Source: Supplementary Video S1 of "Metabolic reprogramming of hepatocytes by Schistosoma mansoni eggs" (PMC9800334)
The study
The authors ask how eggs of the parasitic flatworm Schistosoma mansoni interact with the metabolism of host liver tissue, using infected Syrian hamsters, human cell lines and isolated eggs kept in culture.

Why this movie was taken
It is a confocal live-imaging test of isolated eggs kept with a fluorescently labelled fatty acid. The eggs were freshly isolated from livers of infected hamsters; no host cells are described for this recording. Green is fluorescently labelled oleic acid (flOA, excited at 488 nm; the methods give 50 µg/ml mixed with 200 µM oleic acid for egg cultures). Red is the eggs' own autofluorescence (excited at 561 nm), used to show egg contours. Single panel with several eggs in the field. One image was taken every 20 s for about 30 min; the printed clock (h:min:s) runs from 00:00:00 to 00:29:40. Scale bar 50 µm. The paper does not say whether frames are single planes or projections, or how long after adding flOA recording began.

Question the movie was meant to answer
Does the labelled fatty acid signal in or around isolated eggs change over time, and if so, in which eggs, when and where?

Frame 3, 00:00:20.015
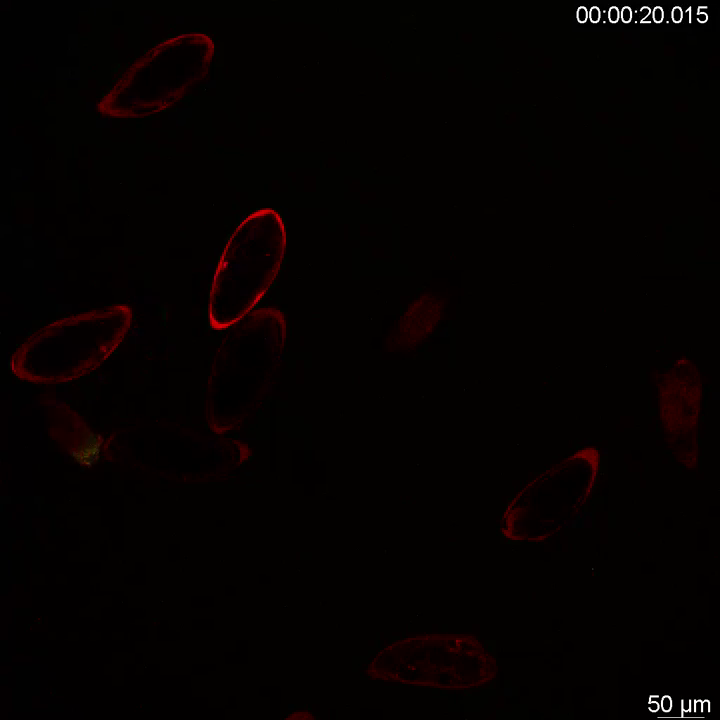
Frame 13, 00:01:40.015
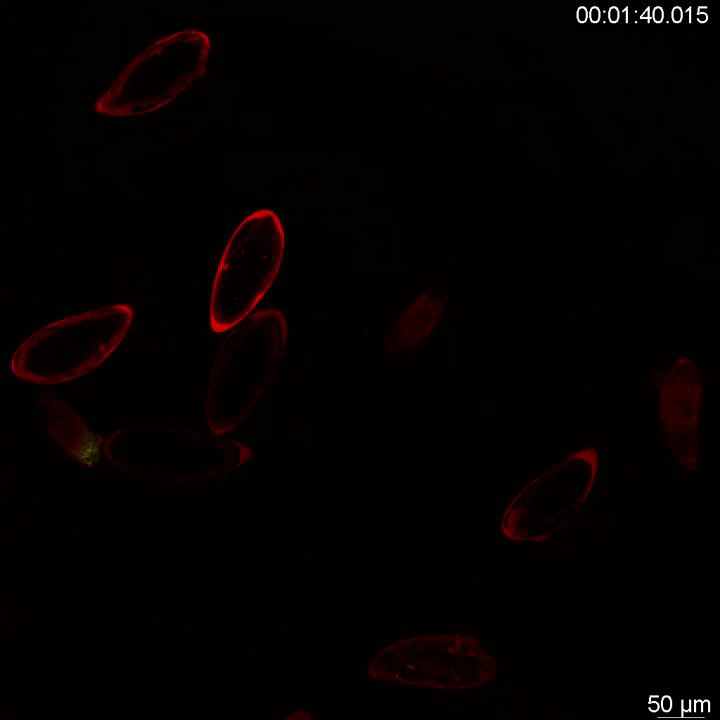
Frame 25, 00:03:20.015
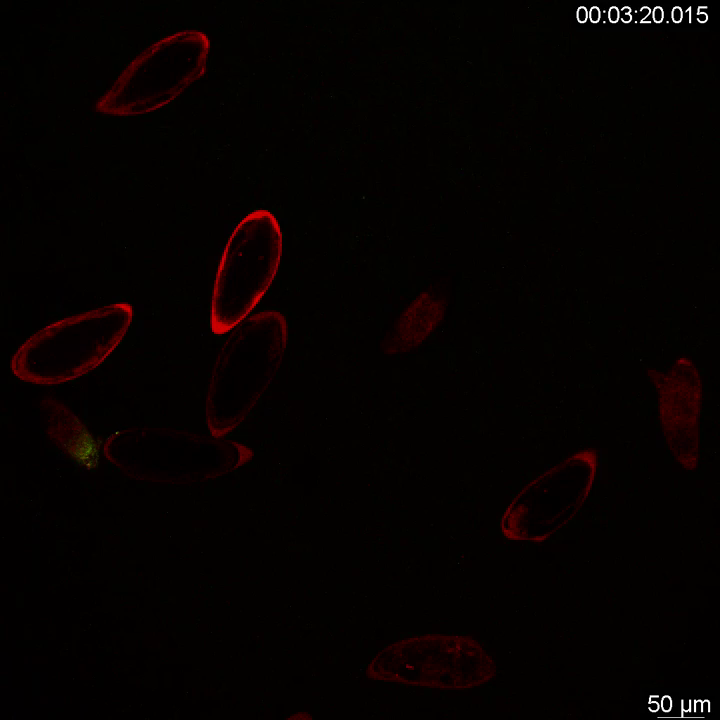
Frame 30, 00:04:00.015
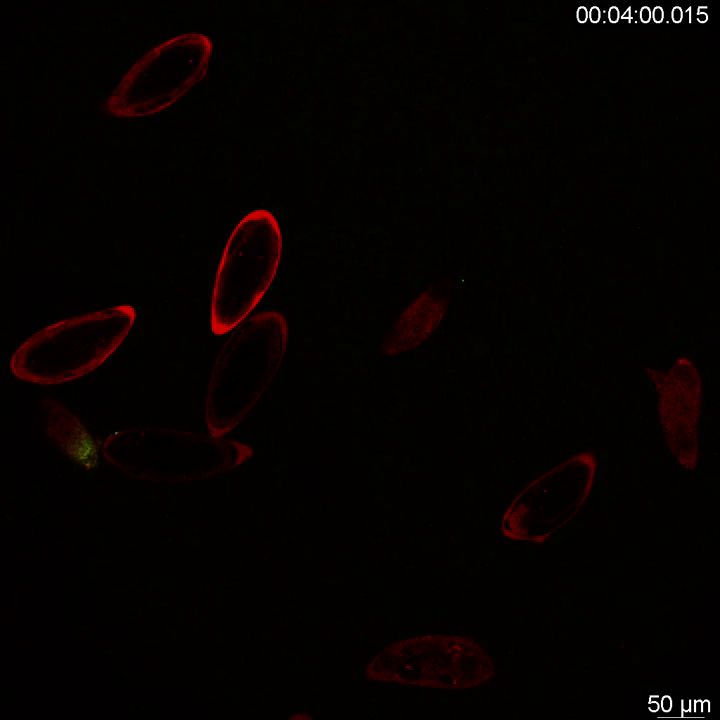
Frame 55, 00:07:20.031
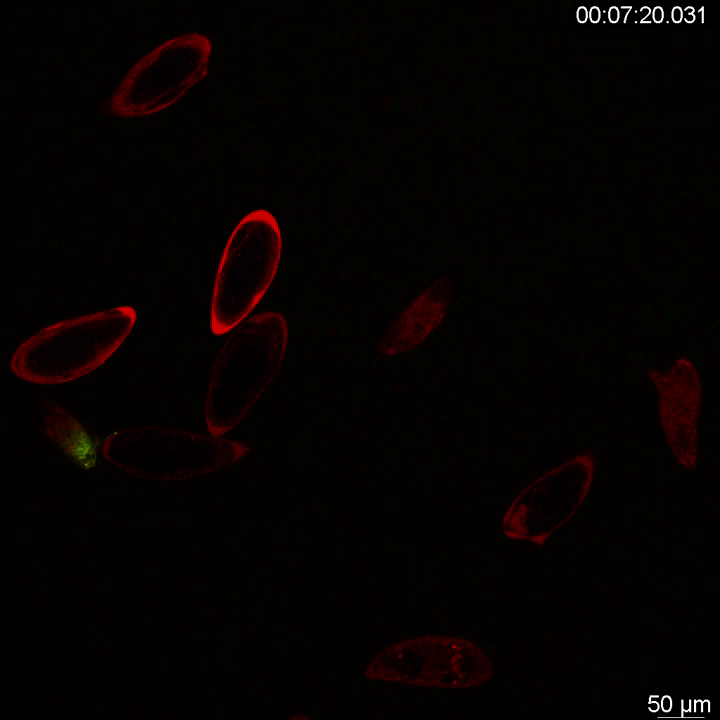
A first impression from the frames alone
One egg loads fatty acid as a polar gradient that starts at one pole and advances along the body. Seen: flOA begins as a cap on one end, turns with the egg in the first 20 s, then strengthens and reaches back along the body until only the far tip stays faint, while the egg lies still. In the later intervals the distal half rises proportionally faster than the first pole. Uniform shell pores feeding the larva should label all sides together. Inference: there is one main entry site (a crack, an incipient opening, or an unusually permeable pole), or lipid-rich tissue is concentrated at that end. The background does not predict a polarity of entry. Cause is unknown and n = 1.

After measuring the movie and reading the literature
Fatty acid reaches one egg's far half late
In a half-hour recording, one of ten parasite eggs takes up a glowing fatty acid, and within the slice being imaged the far half lights up about 12 minutes after the first part, but it is not known whether this reflects one entry site, uneven contents or a tilted slice.

Tests that could not be run come first: no z-stack over time, no viability dye, no second time-lapse. One test went against the reading: in the late plane the gradient largely disappears.

Isolated Schistosoma mansoni eggs were filmed with a green fatty acid. One of ten eggs loads; the other nine show no detectable rise.

Seen: in the slice of frames 3-213, green begins in one part of that egg and reaches the far part later. It is more than one shape growing brighter. Between 500 and 1700 s green rises 2.3-fold near the first-labelled part but 11- to 14-fold in the far half, while red there stays roughly flat for plausible bleed-through corrections. After registration, time to a quarter of each place's own final level rises from about 160 to about 860 s; a simulated egg of fixed shape with the measured drift gives a weaker axial lag (rho 0.36 against 0.78).

Corrections: the focus shifted over the first 8 minutes and the egg later crept about 4 px, inflating the advance and creating a sideways wave that I rejected. The bright 'pole' is the edge of a section, 15-20 px short of the true tip. After the refocus, green relative to red is even through the mid-body and low at both ends, so a source at one pole is not shown. Square-root and linear advance cannot be told apart once focus is steady.

Untested: the cause. A locally leaky egg (0.4) fits the all-or-none contrast, the 2-3% labelling of liver eggs and known entry of other dyes into dead schistosome eggs, but no breach or death marker is visible. A tilted section with even inward penetration (0.3) gains from the late plane. Uneven lipid stores or layers (0.25) gain from droplets at egg ends in Fig. 2F. Drift alone is unlikely (0.05).

The paper reports uptake by this egg as active but gives no direction in the passages read. Fig. 2 and movie S2 are static; S14-S15 pictures could not be opened. The nearest paper is the source itself; what is left as new is a delay in one plane of one egg. Interest is low to modest, mainly as a caution about calling liver-egg uptake active.

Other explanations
1. Tilted section plus even inward penetration, the far part being reached later because it lies at another depth or in another layer: 0.3. For: the section falls short of both tips, lacks side walls, and the other plane is nearly even and drops at both ends. Against: that plane was seen only at the end, when filling may have evened out; the half-to-half delay is long.
2. Even entry, uneven lipid store or layered permeability: 0.25. For: droplets clustered at egg ends in Fig. 2F and an unlabelled tip in Fig. 2E/S2; S. japonicum lipoid bodies lie mainly around the larva's anterior. Against: unequal capacity alone changes final level more naturally than relative timing.
3. Focus or position drift alone: 0.05. Drift is real in the first 8 min and later as a 4-px creep, but the null simulation gives a weaker axial lag and the delay continues after focus steadies.
Active uptake by a living larva is not separately tested: no viability marker; the paper's 4 °C and fixed-host-cell controls used in vitro-laid eggs.

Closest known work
Nearest: PMC9800334 (opened, source): same egg, same dye, rapid uptake by a few liver eggs. New here: only the measured late arrival in the far half of one egg in one plane.
PMC6524036 (opened): S. haematobium eggs; Hoechst and trypan blue label dead, not live, eggs. Same: selective entry into a subset; differs: other species and dyes, end-point, no polarity.
PMC3078923 (opened): restates Hoechst entry into non-viable S. mansoni eggs; no time course.
PMC2575399 (opened): S. japonicum shell pores and anterior lipoid bodies; no uptake test.
PMC8939816 (opened): S. mansoni egg pores and live/dead differences towards host cells; no dye entry into eggs.
PMC12971022 (opened): egg autofluorescence; bears on baseline only.
Ten searches (19-21, 26, 27, 30-32, 34, 35) found no time-lapse of polar lipid or dye entry into a schistosome egg.

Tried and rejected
Sideways wave from the protrusion: removed by registration (rho -0.57 to 0.15) and reproduced by the drift null. 'Gradient persists in the second plane': withdrawn as evidence for one entry pole after measuring both ends. 'Neighbours exclude dye below medium': withdrawn, sub-count differences in a compressed file. 'Five neighbours': corrected to nine. Rank-one test: insensitive to the dim front. Absolute-threshold onsets: delayed by simple scaling too. Diffusion law: undecided. Checks failed in part (memory; unsupported option).

